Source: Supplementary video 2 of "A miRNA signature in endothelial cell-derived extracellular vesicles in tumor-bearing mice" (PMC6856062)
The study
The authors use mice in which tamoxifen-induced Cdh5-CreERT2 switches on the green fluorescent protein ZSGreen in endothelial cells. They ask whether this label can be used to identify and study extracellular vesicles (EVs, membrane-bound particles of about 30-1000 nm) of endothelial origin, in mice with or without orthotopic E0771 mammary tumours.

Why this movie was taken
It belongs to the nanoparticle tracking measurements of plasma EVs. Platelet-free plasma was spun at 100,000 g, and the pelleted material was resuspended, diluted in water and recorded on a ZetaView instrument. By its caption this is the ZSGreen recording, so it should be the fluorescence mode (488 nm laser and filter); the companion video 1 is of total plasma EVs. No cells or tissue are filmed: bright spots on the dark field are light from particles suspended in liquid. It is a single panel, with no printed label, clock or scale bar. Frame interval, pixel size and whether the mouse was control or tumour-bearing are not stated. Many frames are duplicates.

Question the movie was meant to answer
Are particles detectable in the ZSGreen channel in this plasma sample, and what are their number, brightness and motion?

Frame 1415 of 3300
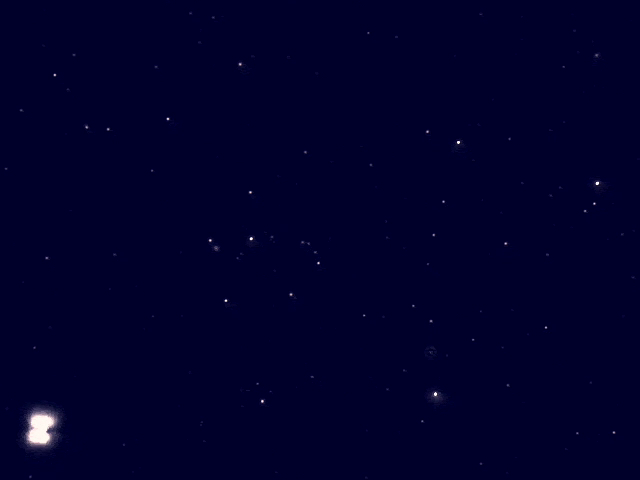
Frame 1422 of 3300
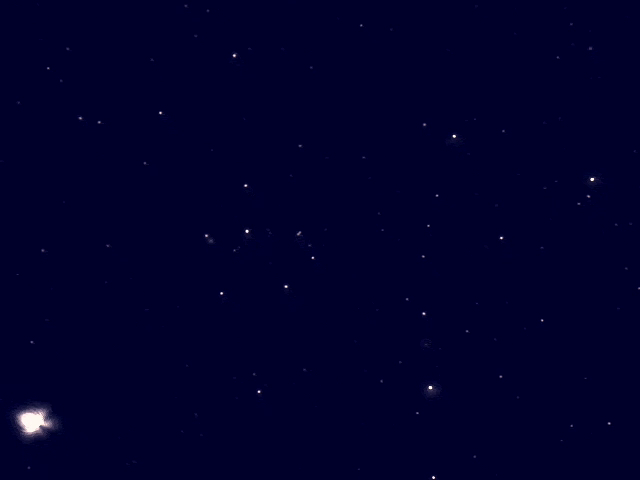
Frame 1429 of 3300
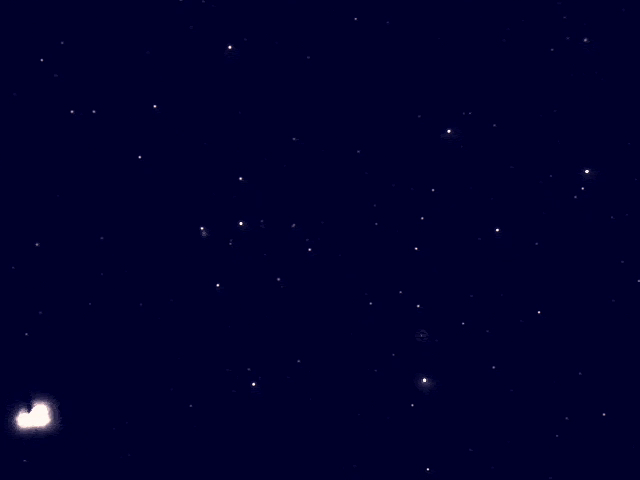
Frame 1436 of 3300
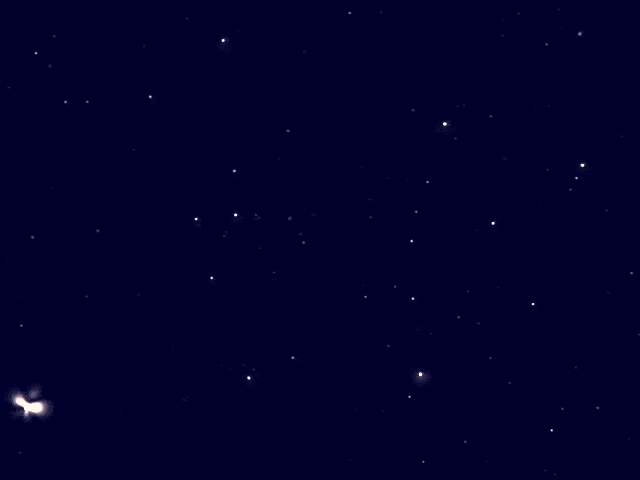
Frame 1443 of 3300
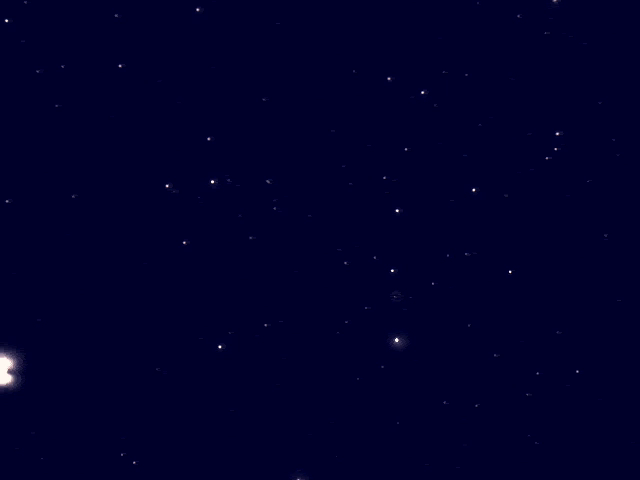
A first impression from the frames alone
Lobes, dark notches and rays in a nominal fluorescence recording look like coherent scatter. Seen: the first body changes from stacked lobes to a single core, a notched double lobe, a plumed dumbbell and back to two lobes (1414-1443). The second changes from a compact mass to a multi-lobed cross and a three-rayed fan (1885-1975). Neighbouring small particles hold roughly steady. Established: fluorescence emission is incoherent and should not form pose-dependent interference rays, whereas laser light scattered by an irregular micrometre-scale body can. Inference: some 488 nm light may pass the filter, or the recording may be partly scatter mode, so bright spots would not all be ZSGreen. Clumps of the tetrameric fluorescent protein, EV clusters or platelet debris remain possible identities. Saturation and defocus limit this reading.

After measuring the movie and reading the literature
Two "fluorescent" bodies look like scattered laser light
In the recording labelled as green-fluorescent, 2 of about 8 large bright bodies keep changing between lobed and rayed shapes, as many large bodies do in the companion scattered-light recording, so these two are probably seen at least partly by scattered laser light; the small spots were not tested.

The tests that would settle this cannot be run: there is no recording of reporter-negative plasma or plain beads, and no unsaturated image of the same body in both modes. One test I had relied on, change in total light, came out against me. Compact bodies in the same movie vary 1.6-2.3-fold and round discs in the companion movie 1.5-7.8-fold, so the changes in the two lobed bodies are not special.

What is seen is clear. About 8 large bodies cross this movie, and 2 of them change between lobed and rayed shapes; the others stay compact. The first alternates among a dumbbell with a plume, a core with a jet and stacked lobes, and two of these views come back later (r=0.94 and 0.97). The second goes from nearly round to a cross, a five-rayed star and a fan. Small spots nearby keep a steady summed light (CV 0.09-0.10), and no kept frame is repeated. The first reader's description holds.

The cause is inferred. The authors' total-vesicle movie, scatter by its caption, contains many such bodies: about 15 of its 24 largest tracks look lobed or rayed by eye, some with the same broad petals, together with round discs. Incoherent fluorescence is not expected to open and close radial notches as a body turns; coherent laser scatter from an irregular particle is. I therefore favour scatter as the main source of these shapes, at about 70%, knowing that it rests on shape judged by eye in clipped images. A tumbling fluorescent clump is the main rival (20%), best for the first body.

The wider suggestion, that the ordinary bright spots are not ZSGreen, is untested. Bleaching and flicker were uninformative, and the roughly seven-fold lower spot count (57 against 416.5) fits a fluorescent subset as well as a less sensitive setting. Two bodies cannot alter the reported vesicle numbers noticeably (inference). In the paper's favour, ImageStream and wild-type flow cytometry support ZSGreen in vesicles by other means.

The paper neither mentions nor shows these bodies. The nearest opened paper explains speckle from scattered laser light in light-sheet imaging, and an NTA review states that the filter must block the laser. The principle is known; what remains is a modest caution about this recording and the value of a reporter-negative plasma control at identical settings.

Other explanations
1. Tumbling fluorescent clump with real lobes (ZSGreen aggregate, EV cluster, platelet debris), about 20%. For: recurring two- and three-lobed outlines, especially body 1. Against: change between near-round, cross and five-rayed star in body 2. A clump that both fluoresces and scatters counts under the best reading.
2. Refraction, defocus or lens aberration acting on a fluorescent or autofluorescent body, about 10%. For: compact bodies also have lopsided halos and large light changes. Against: the other 6 or so large bodies in the same movie show no rays.
3. Clipping, compression, splicing or laser flicker as the whole cause, under 5%.
4. Whole file in scatter mode (a route to the best reading, not an alternative to it): undecided. Median 57 spots per frame against 416.5 also fits a fluorescent subset, lower sensitivity or other dilution. Bleaching test uninformative: 9 tracks against 60.

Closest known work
Nearest: PMC6789506 (opened in passages): scattered coherent laser light forms speckle on a light-sheet camera. Same principle; not NTA or EVs.
PMC11477862 (opened in passages): NTA review; fluorescence mode uses a long-pass filter to block the laser; scatter cannot tell EVs from aggregates. 
PMC12281464 (opened in passages): scatter from large particles may mask small fluorescent ones; filter mitigates. 
PMC6707283 (opened in passages): paired scatter and fluorescence NTA with isotype controls; free label is counted. 
PMC8699990 (opened in passages): ZetaView F488 protocol for plasma EVs.
Left as new: only that 2 bodies in this published fluorescence-labelled movie look like the scatter class. No paper found showing this in 7 title-and-abstract searches.

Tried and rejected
Total-light change as a sign of scatter: withdrawn, as compact bodies and round discs vary as much. Solidity: overlaps. Angular CV: rayed bodies 0.31-0.84, stars in video 1 0.29-0.61, round disc in video 1 0.10-0.31 (last row of that output cut off), but the compact body in this movie gives 0.34-0.71, so the measure fails inside this movie. Automatic ray count: clipped, spiky stars scored only 4-5. Bleaching: no consistent fall in either movie, too few tracks. Flicker of unsaturated spots: 0.22 vs 0.18 medians, overlapping. Fig. 3c matching: no match. My first statement that rays here are broader than those in video 1 was wrong: video 1 has broad ones too.

